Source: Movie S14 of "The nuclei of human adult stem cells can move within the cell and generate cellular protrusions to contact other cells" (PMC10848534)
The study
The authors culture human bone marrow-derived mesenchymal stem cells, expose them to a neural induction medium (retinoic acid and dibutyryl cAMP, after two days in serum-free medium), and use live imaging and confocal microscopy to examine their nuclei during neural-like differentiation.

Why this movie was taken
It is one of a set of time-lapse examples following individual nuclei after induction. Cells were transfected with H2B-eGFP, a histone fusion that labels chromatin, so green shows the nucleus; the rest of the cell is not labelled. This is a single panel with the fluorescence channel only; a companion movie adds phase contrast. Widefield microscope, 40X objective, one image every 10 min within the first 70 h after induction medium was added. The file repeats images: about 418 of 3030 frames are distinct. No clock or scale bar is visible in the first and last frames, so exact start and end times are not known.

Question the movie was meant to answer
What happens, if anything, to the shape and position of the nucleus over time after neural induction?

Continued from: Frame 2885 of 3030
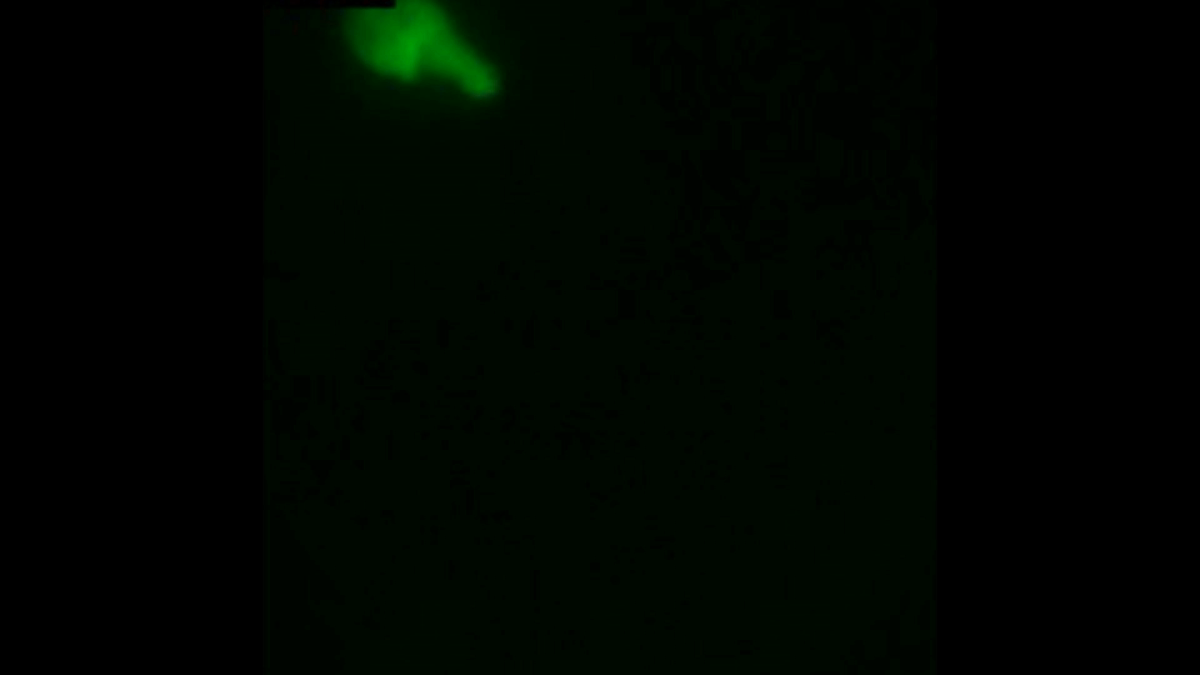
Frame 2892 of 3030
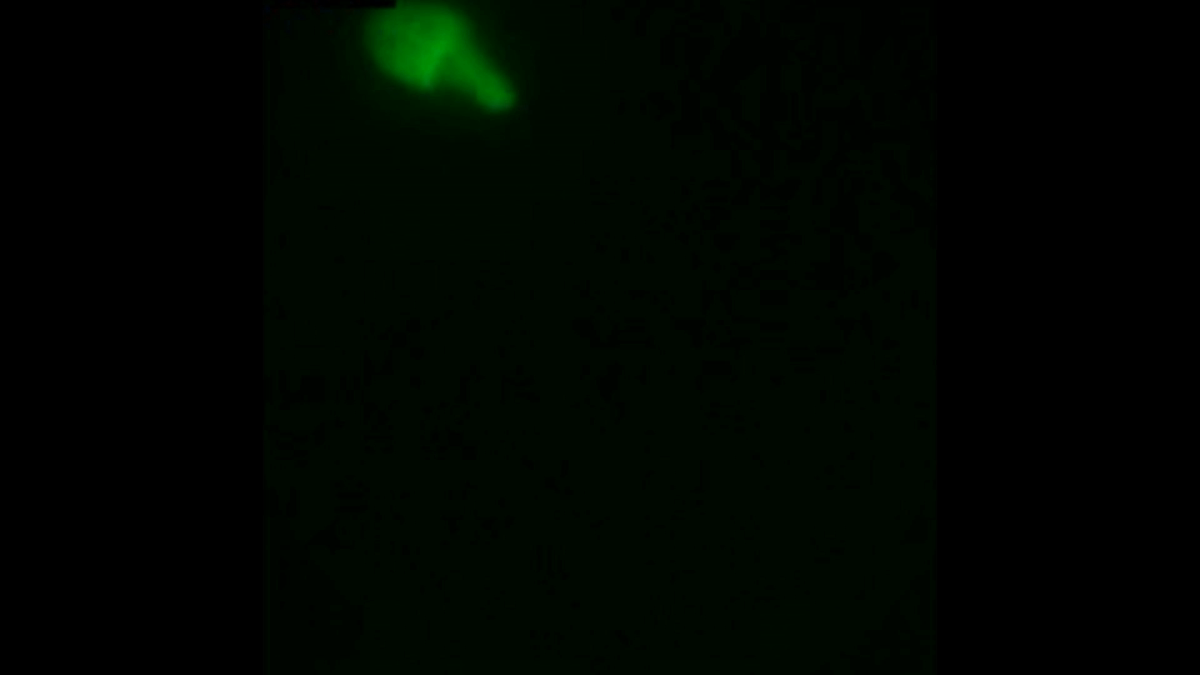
The nucleus shifts as a unit, finger first, opposite to the recent travel in which the larger lobe led. Over roughly 10 min, or about one distinct image, the finger's tip and the cleft move by similar amounts, about a tenth of the nuclear length, with little rotation. The finger therefore neither stretches nor retracts noticeably, and the joined lobes move together. The step almost exactly undoes the step into the preceding distinct image, so a brief stage or registration jump is the simplest reading; a shifted balance of microtubule-motor or actomyosin pulls, or cell-body recoil, remains possible. No neighbour is in view to decide.

The crease at the cleft is crisper and mottled chromatin is clearer in the larger lobe. Refocusing explains this more simply than compaction, and suggests that the late dimming was at least partly defocus. The sharp bright-to-dim border still fits overlapping nuclear parts. More of the larger lobe is now visible, and its chromatin is continuous with the finger and unfragmented.

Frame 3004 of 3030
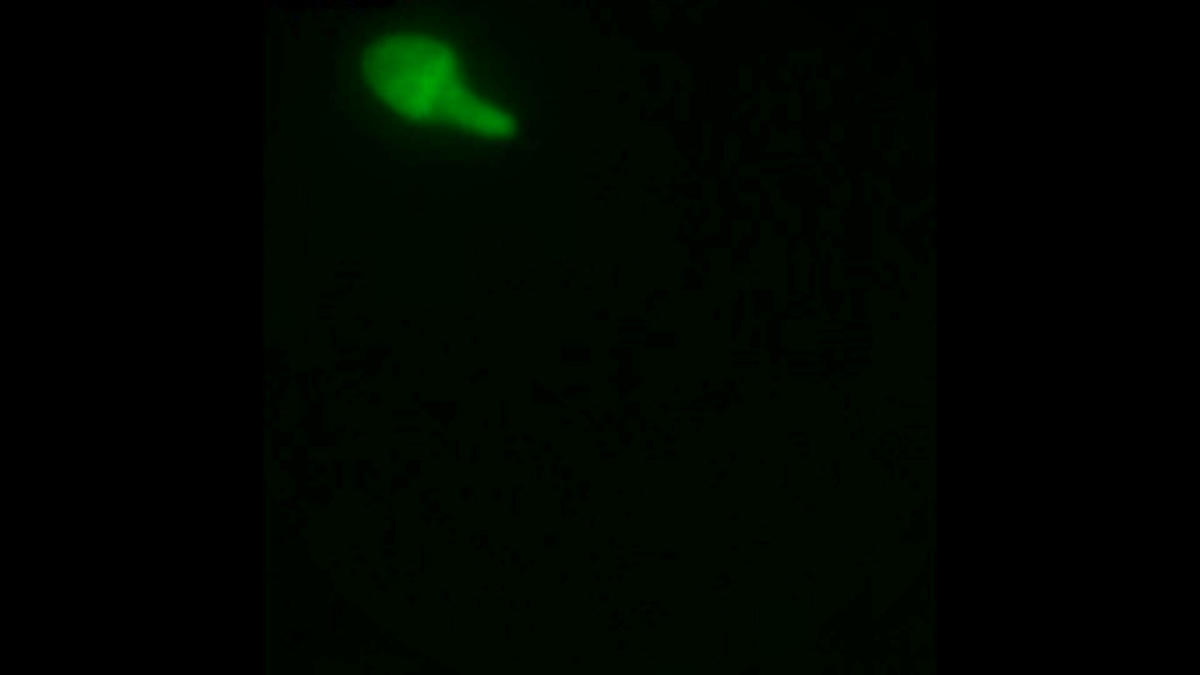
The nucleus straightens out its hook and then turns as a unit, so its finger behaves like a flap hinged at the waist. Over roughly 2.6 h, estimated from the distinct images, the cleft beside the finger first stays open and deepens slightly. Then, within about 25 min, the finger swings some 40° into line with the larger lobe and the cleft disappears. Over the next hour or so the whole nucleus turns back about 25° without reforming the cleft, then nearly stops. Unfolding and turning are therefore separable, perhaps a local cytoskeletal pull released at the waist, followed by torque on the whole nucleus or cell.

The bright H2B crease survives as a band across the finger's base, fitting a retained envelope fold or overlap there. With the cleft gone, a narrow finger again meets a rounded lobe, so the earlier broad shoulder was probably mostly folding or roll rather than a lasting relaxation of the waist. Net travel is small and lacks a drift reference. Chromatin remains continuous and unfragmented, with no splitting.

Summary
The nucleus is a deformable body whose shape reflects a balance between chromatin and lamina stiffness and cytoskeletal forces, probably from microtubule motors and actomyosin acting through LINC complexes. H2B-eGFP shows only the chromatin; the companion phase-contrast movie of the same nucleus adds the cell. Times are estimated from distinct images and counted from the movie's start.

For about 9 h the nucleus mostly turned and shifted as a smooth ovoid, developing a crease only toward the end. It collapsed within about 20 min soon after 9 h, as the cell rounded up, then became kidney-shaped by about 12.6 h, its notch facing the rounded cytoplasm. Until about 30 h it rocked, turned in bursts and travelled along the cell's rim, while its notch deepened and relaxed. It bent into a crescent around 31-36 h, folded at about 36.5 h, and opened into two lobes by about 38 h. By 44 h a short neck was pinched from both sides, with the larger lobe starting to bulge from the cell. From 50 to 69 h the smaller lobe alternated between knob and finger, and the nucleus folded and straightened again. Chromatin stayed connected and interphase-like, without mitosis, fragmentation or completed splitting.

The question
Both shape and position change, repeatedly and partly reversibly. The ovoid of frame 1 becomes a kidney (547), a tapered form (1324), a dumbbell (1905, 2164) and a lobe with a finger (3004). The nucleus also rotates and moves in bursts, as in frames 1254-1324.

The movie answers clearly for shape and orientation, but only partly for position. Opposite movement of the neighbour argues against stage drift in several intervals, and the companion movie shows the nucleus passing around the rounded cytoplasm, so much of the mid-movie motion is probably within the cell; rolling of the cell is not fully excluded, and late travel is partly whole-cell. In the study's uninduced control movie, a nucleus also turned and shifted but stayed a smooth ovoid for about 20 h. That links the remodelling, rather than rotation as such, to induction, although single nuclei cannot prove it or show which forces act.

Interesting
First, projected nuclear area falls to roughly half or less and does not recover by the end (compare frames 1, 547 and 3004). The fall coincides with cell rounding, so the nucleus has probably thickened after losing flattening tension, though volume loss is possible. Confocal volume measurements with live actin labelling, plus ROCK inhibition or confined spreading, would test this.

Second, the neck persists for many hours without splitting, while the smaller lobe's projected area falls by about two-thirds between 41 and 69 h and the larger lobe's grows by about 40%. Chromatin may pass through the neck, or the smaller lobe may turn edge-on. I am moderately sure of the trend and unsure of the mechanism. Three-dimensional imaging of lamin and chromatin with actin and microtubules, followed by lamin A/C depletion, could distinguish these.

Third, turning comes in bursts with reversals, and the notched flank mostly stays toward the cytoplasm, as if the nucleus circles it. Competing motors may engage intermittently. I am confident of the rotation but not of its source. Centrosome and cortex labels, with dynein inhibition or LINC disruption, would test this.

